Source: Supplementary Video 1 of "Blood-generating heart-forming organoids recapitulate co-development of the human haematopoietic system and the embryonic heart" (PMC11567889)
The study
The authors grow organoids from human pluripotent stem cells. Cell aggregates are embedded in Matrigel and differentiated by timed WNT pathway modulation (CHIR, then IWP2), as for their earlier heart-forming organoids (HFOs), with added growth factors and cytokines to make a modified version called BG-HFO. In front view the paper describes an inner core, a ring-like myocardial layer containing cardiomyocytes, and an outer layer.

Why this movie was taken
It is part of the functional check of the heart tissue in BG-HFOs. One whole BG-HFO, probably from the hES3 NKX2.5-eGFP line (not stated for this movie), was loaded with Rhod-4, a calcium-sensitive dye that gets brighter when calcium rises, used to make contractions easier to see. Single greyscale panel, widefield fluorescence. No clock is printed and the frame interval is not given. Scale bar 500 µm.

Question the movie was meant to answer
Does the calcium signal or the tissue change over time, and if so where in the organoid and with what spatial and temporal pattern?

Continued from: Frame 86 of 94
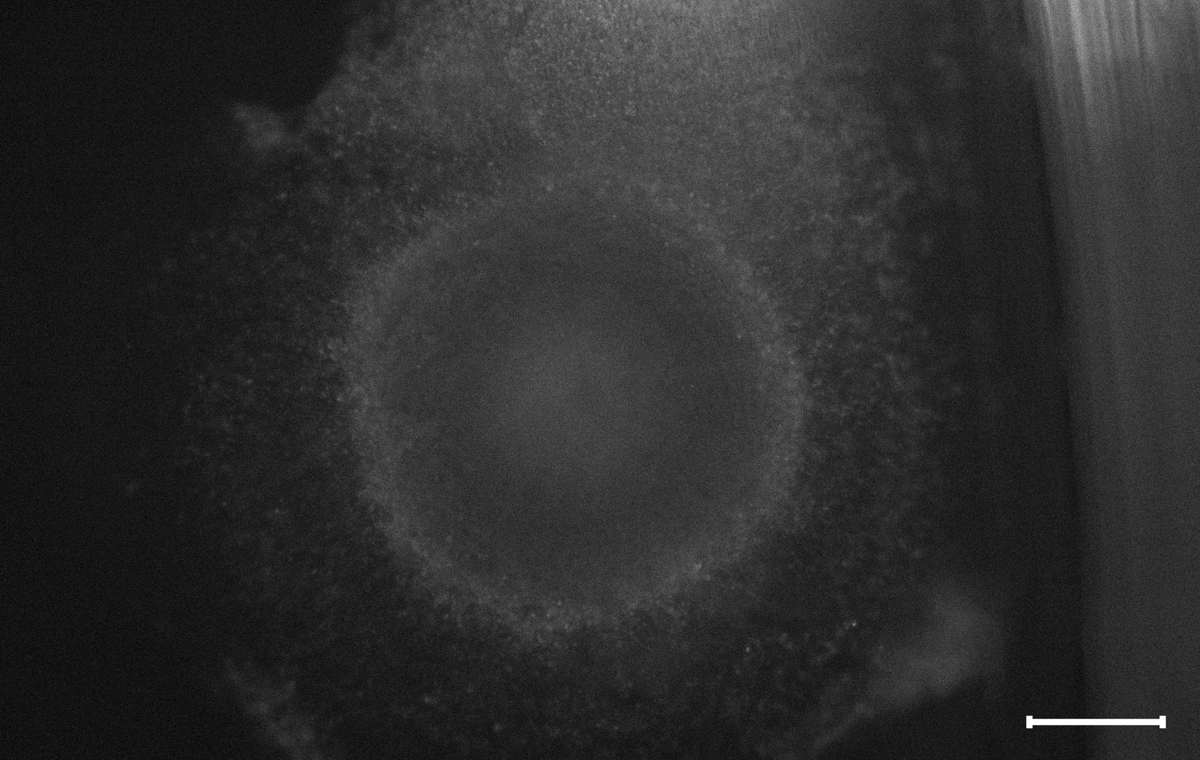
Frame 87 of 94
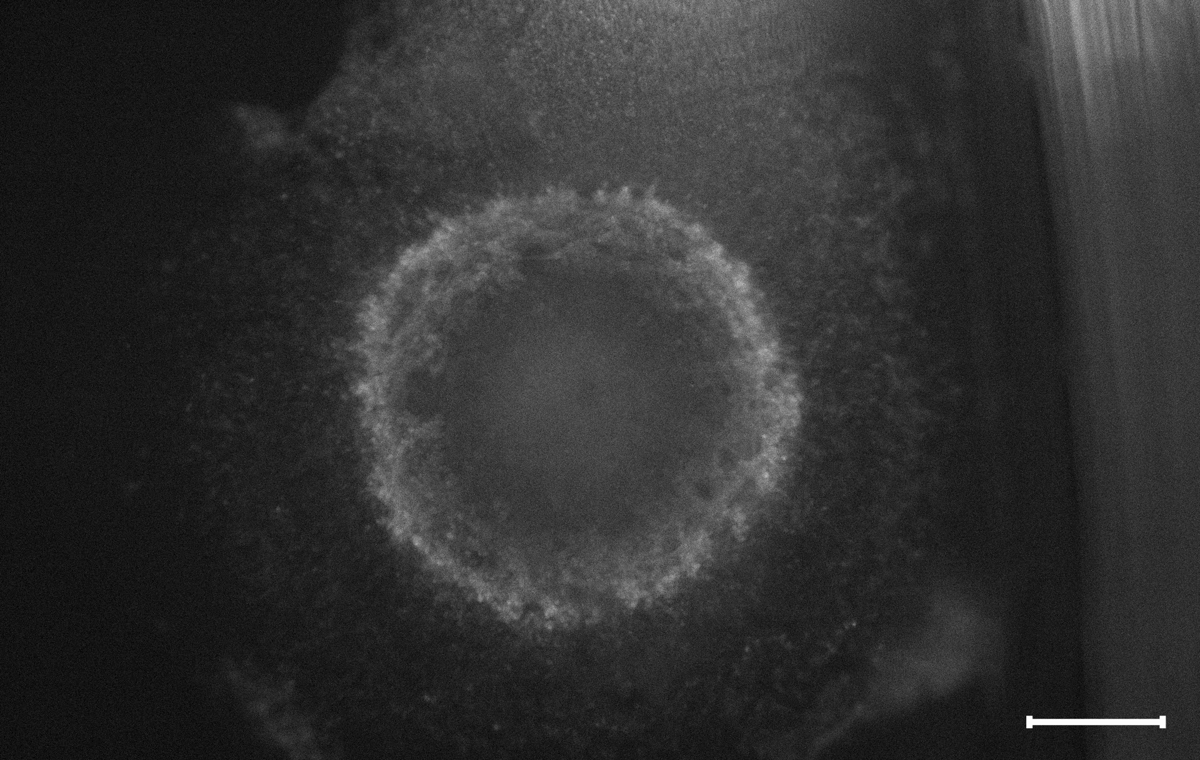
The myocardial ring fires a fourth full transient, confirming that the faint rise in frame 86 was its onset. Rhod-4 jumps around the whole circumference in one frame and the inner-edge strands reappear, while the core stays dim, so the cardiomyocytes remain well coupled after the longest pause. The far arc already reaches about nine-tenths of its third-beat rise and the wall-facing arc about two-thirds, so the far side leads here as in its onset frame, though no travelling front is resolved.

The ring is already shortening, by about 11 µm inward on the far side and 8 µm beside the wall, roughly half of the excursion seen at earlier peaks. Outer-layer tissue next to it is drawn inward as well. Force is thus still building while calcium is high. Dark gaps again appear in the wall-facing arc, as at the third beat, favouring spaces or consistently silent cells.

This upstroke follows the third by about 37 frames, close to twice the earlier 18-frame interval. A missed beat could explain that, but the first interval of roughly 30 does not fit such a multiple, so irregular pacemaking is at least as likely.

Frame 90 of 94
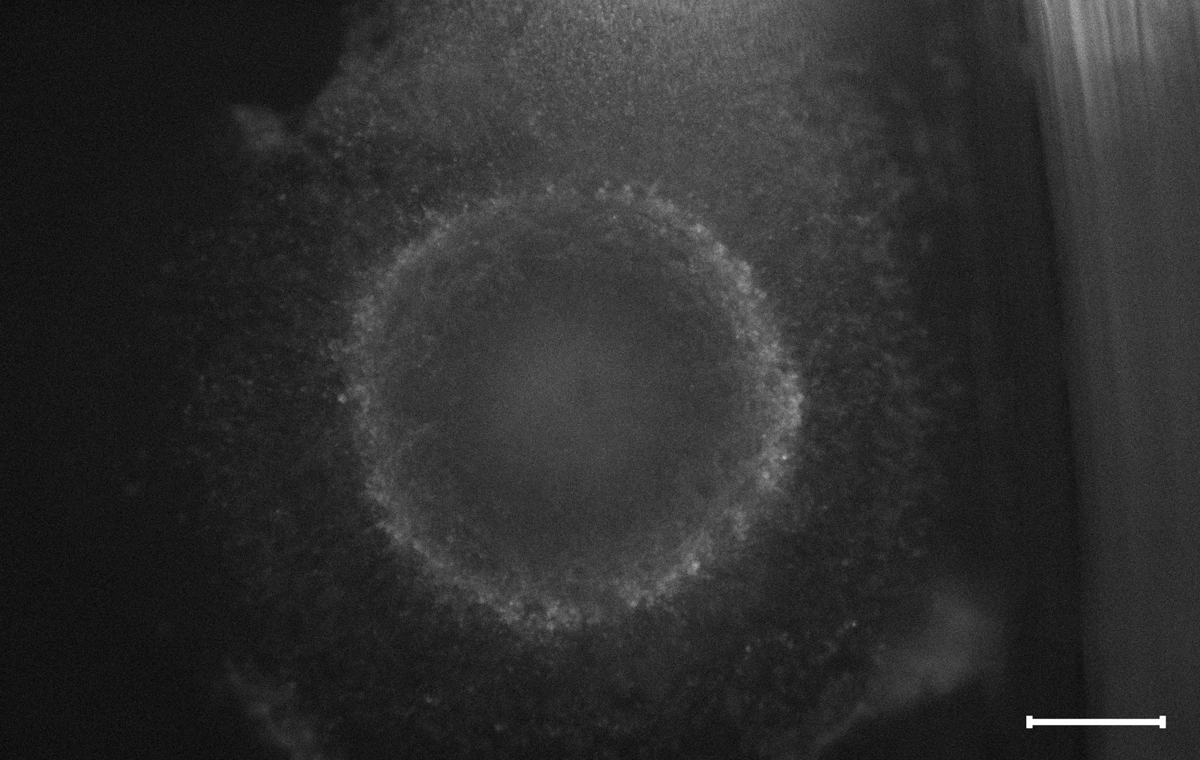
The cardiomyocytes peak and then clear the fourth transient, repeating the spatial order of the earlier beats after the longest pause. At frame 88 the wall-facing arc makes much the larger further gain, while the far arc is already at its maximum. By frame 89 the inner-edge strands and far arc are fading, and by frame 90 the whole ring has dropped steeply, with the wall side still brightest. The core dims only slightly. The later peak on the wall side adds to the evidence for earlier far-side activation, although local differences in calcium handling remain possible.

Two frames after the peak, the decay resembles that of the early third beat, so the preceding rest has no obvious effect on clearance, probably by SERCA and the sodium-calcium exchanger.

The ring is tightest at frame 88, drawn in by about 21 µm on the far side and 17 µm beside the wall. Both sides then relax. By frame 89 the far side has given back about two-fifths of its shortening and the wall side about a fifth, and by frame 90 most of both is gone. Movement thus follows calcium closely and in the same order, as expected if crossbridges detach as troponin unloads.

The single cell outside the far arc flares once more at frames 89 to 90, after the ring's peak, as it did at the second beat.

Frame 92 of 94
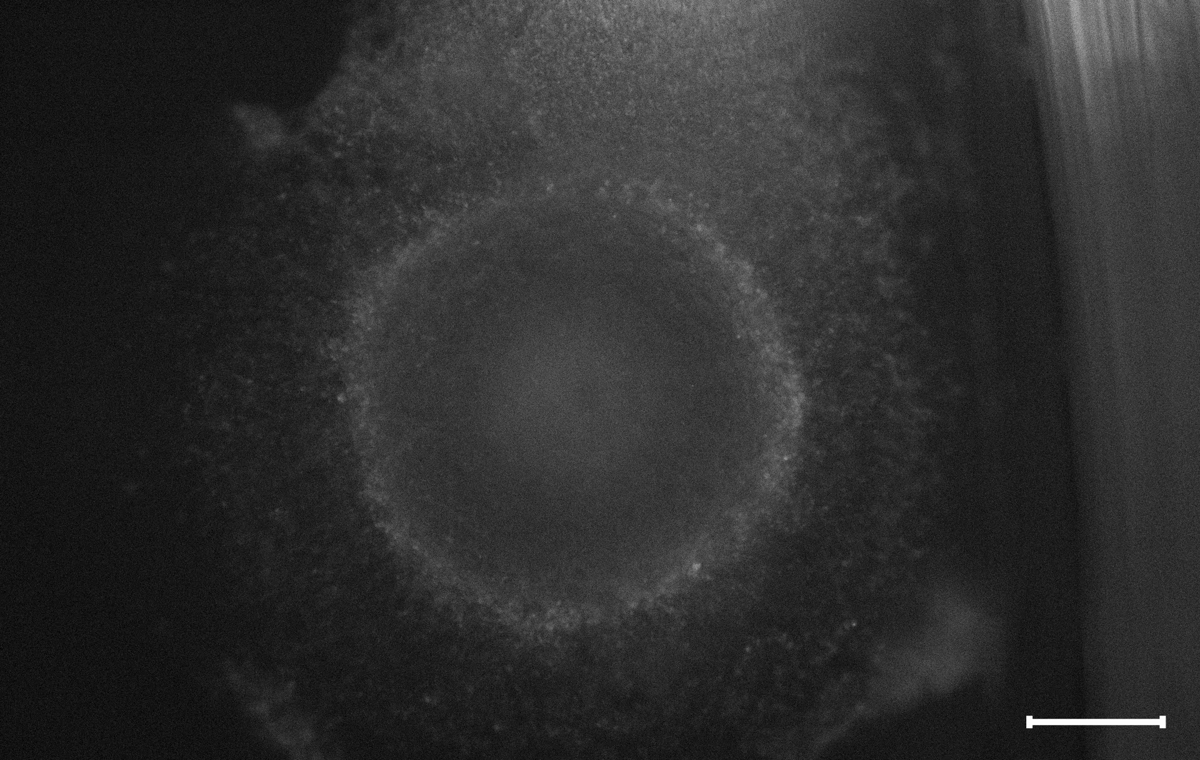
The cardiomyocytes keep clearing calcium from the fourth transient, and the myocardial ring nears rest with its relaxation almost complete. Rhod-4 falls in both frames around the whole circumference: the last inner-edge strands on the far side dissolve, that arc becomes a faint haze, and the wall-facing arc loses most of its excess while staying slightly brighter. The core holds level, so the loss again belongs to the muscle layer.

Four frames after its peak, the ring is a faint rim, much like the earlier beats at a similar stage. Clearance, probably by SERCA and the sodium-calcium exchanger, thus follows a similar course after the shortest and longest pauses, although this sampling could hide small differences.

The outer edge shifts outward only marginally, far less than calcium drops, so most crossbridges have probably already detached. One sharp grain low on the wall-facing side persists as its neighbours fade, suggesting heavier dye loading or slower calcium removal in that spot.

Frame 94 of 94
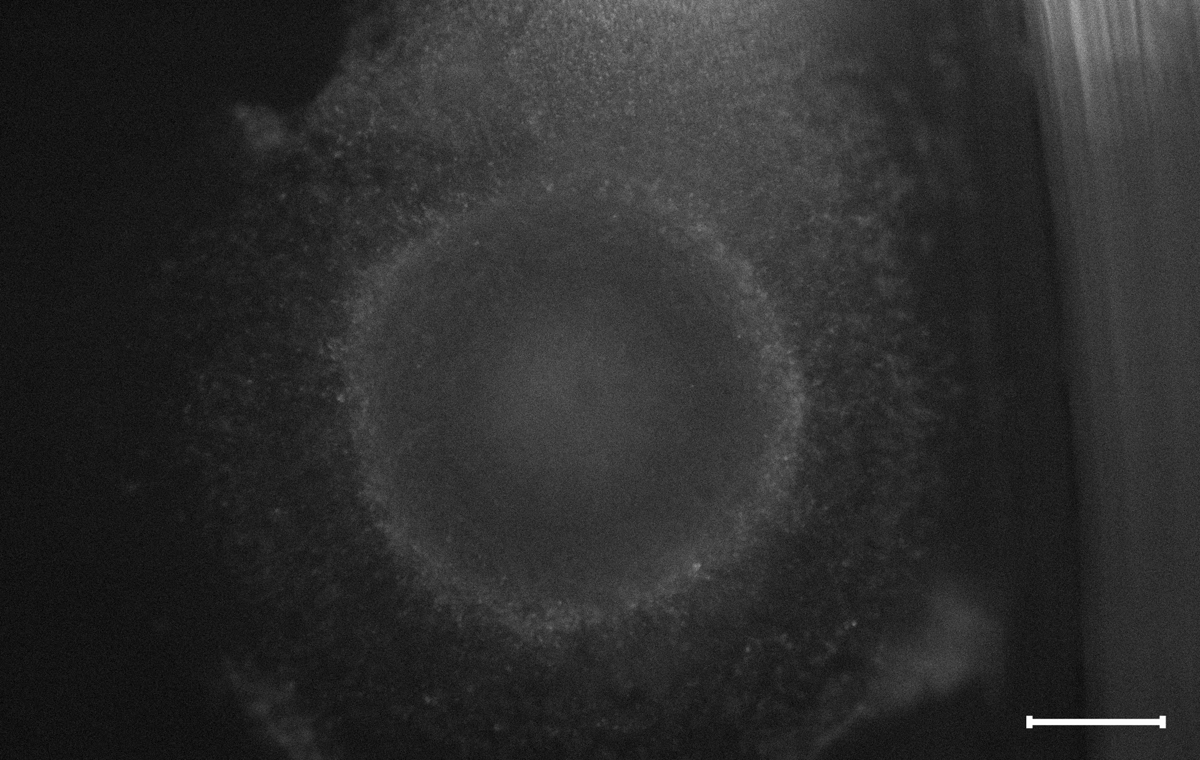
The cardiomyocytes enter the slow tail of calcium clearance after the fourth transient, and the movie ends with the myocardial ring almost at rest. Rhod-4 falls a little in each frame, mainly as the wall-facing arc loses its remaining excess, while the core holds level. The drops are much smaller than those just after the peak, as expected when SERCA and the sodium-calcium exchanger work on calcium already near its resting level. The ring's outline is steady, so relaxation is essentially complete.

The sharp grain low on the wall-facing side also dims but stays visible, so slow calcium removal may contribute there as well as heavier dye loading.

Across the movie, the ring fires four whole-circumference transients, roughly 31, 18 and 37 frames apart, and tightens by about two per cent with each. The muscle layer is therefore excitable, well coupled and contractile, but its spontaneous pacing is irregular; without a frame interval, no beat rate follows.

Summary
The BG-HFO's myocardial ring behaves as a coupled, self-exciting muscle. Its cardiomyocytes fire four whole-ring Rhod-4 transients, brightest near frames 2, 33, 51 and 88 (no time calibration), so the intervals are roughly 31, 18 and 37 frames. The first was already under way at frame 1. Each upstroke seen in full recruits the whole circumference within about two frames, probably through gap junctions. Calcium then falls steeply for three or four frames and tails off over several more, as expected of removal by SERCA and the sodium-calcium exchanger. All four transients come with contraction: the far and wall sides move inward by some 15 to 20 µm each, narrowing the ring by about two per cent and pulling the outer layer with it. Shortening lags calcium on the way up, and relaxation follows its fall closely, consistent with troponin binding, unloading and crossbridge detachment. Between beats the ring rests, dim and still (frames 31 and 78), and frame 94 ends near rest. The core stays dim, while a few cells at the ring's outer edge flash independently.

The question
Yes: both calcium and tissue change, and the movie answers where and in what pattern clearly, but timing only partly. Calcium rises around the whole myocardial ring, including its inner-edge strands (compare frames 31 and 33, or 78 and 87). The core brightens only by about a tenth, smoothly and in step, which out-of-focus light from the muscle could explain. Transients are repeated, rapid in onset, slower in decay and irregularly spaced. Contraction is clear at frames 2, 33, 51 and 88, with relaxation at 5, 35, 53 and 90. The arc away from the wall leads: the third and fourth beats start there (frames 49 and 86), and the wall-facing arc rises about half a frame later, with the stretches between them intermediate. No moving wavefront is resolved. The lag is small beside the transient's width, closer to the companion organoid described as synchronous than to the one described as circular. Beat rate and conduction speed cannot be obtained without the frame interval.

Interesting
1. The third and fourth beats begin in the same small stretch of the far arc, and the far arc leads in all four. This suggests a fixed initiation site, like the initiation point reported in individual heart-forming organoids (PMC8192303). The wall-facing arc also decays slightly more slowly, so its later recovery is not all conduction delay. Confidence: high for the order, moderate for a fixed site. Test with high-speed voltage mapping, local pacing and HCN4 staining.

2. Beat intervals vary about twofold, yet decay looks similar after short and long pauses. Pacing may be unstable, or impulses may sometimes fail to spread, while clearance stays robust. Confidence: moderate for irregularity over only three intervals, low for the mechanism. Test with longer timed recordings, ivabradine and isoproterenol.

3. A few cells at the outer rim flash without exciting the ring: a cluster on the far side peaks twice (frames 20 and 69), a neighbouring cell flares about every 14 to 23 frames regardless of the beats (near 18, 35, 49, 72 and 90), and one on the wall side stays high around frames 8 to 12. They could be non-muscle cells using store release or poorly coupled cardiomyocytes. Confidence: high that they flash, low on identity. Test by combining calcium imaging with NKX2.5-eGFP, then endothelial and blood-cell staining. Blocking L-type channels would help more than blocking IP3 receptors, because IP3-receptor block also weakens transients in stem-cell-derived cardiomyocytes (PMC3069979).

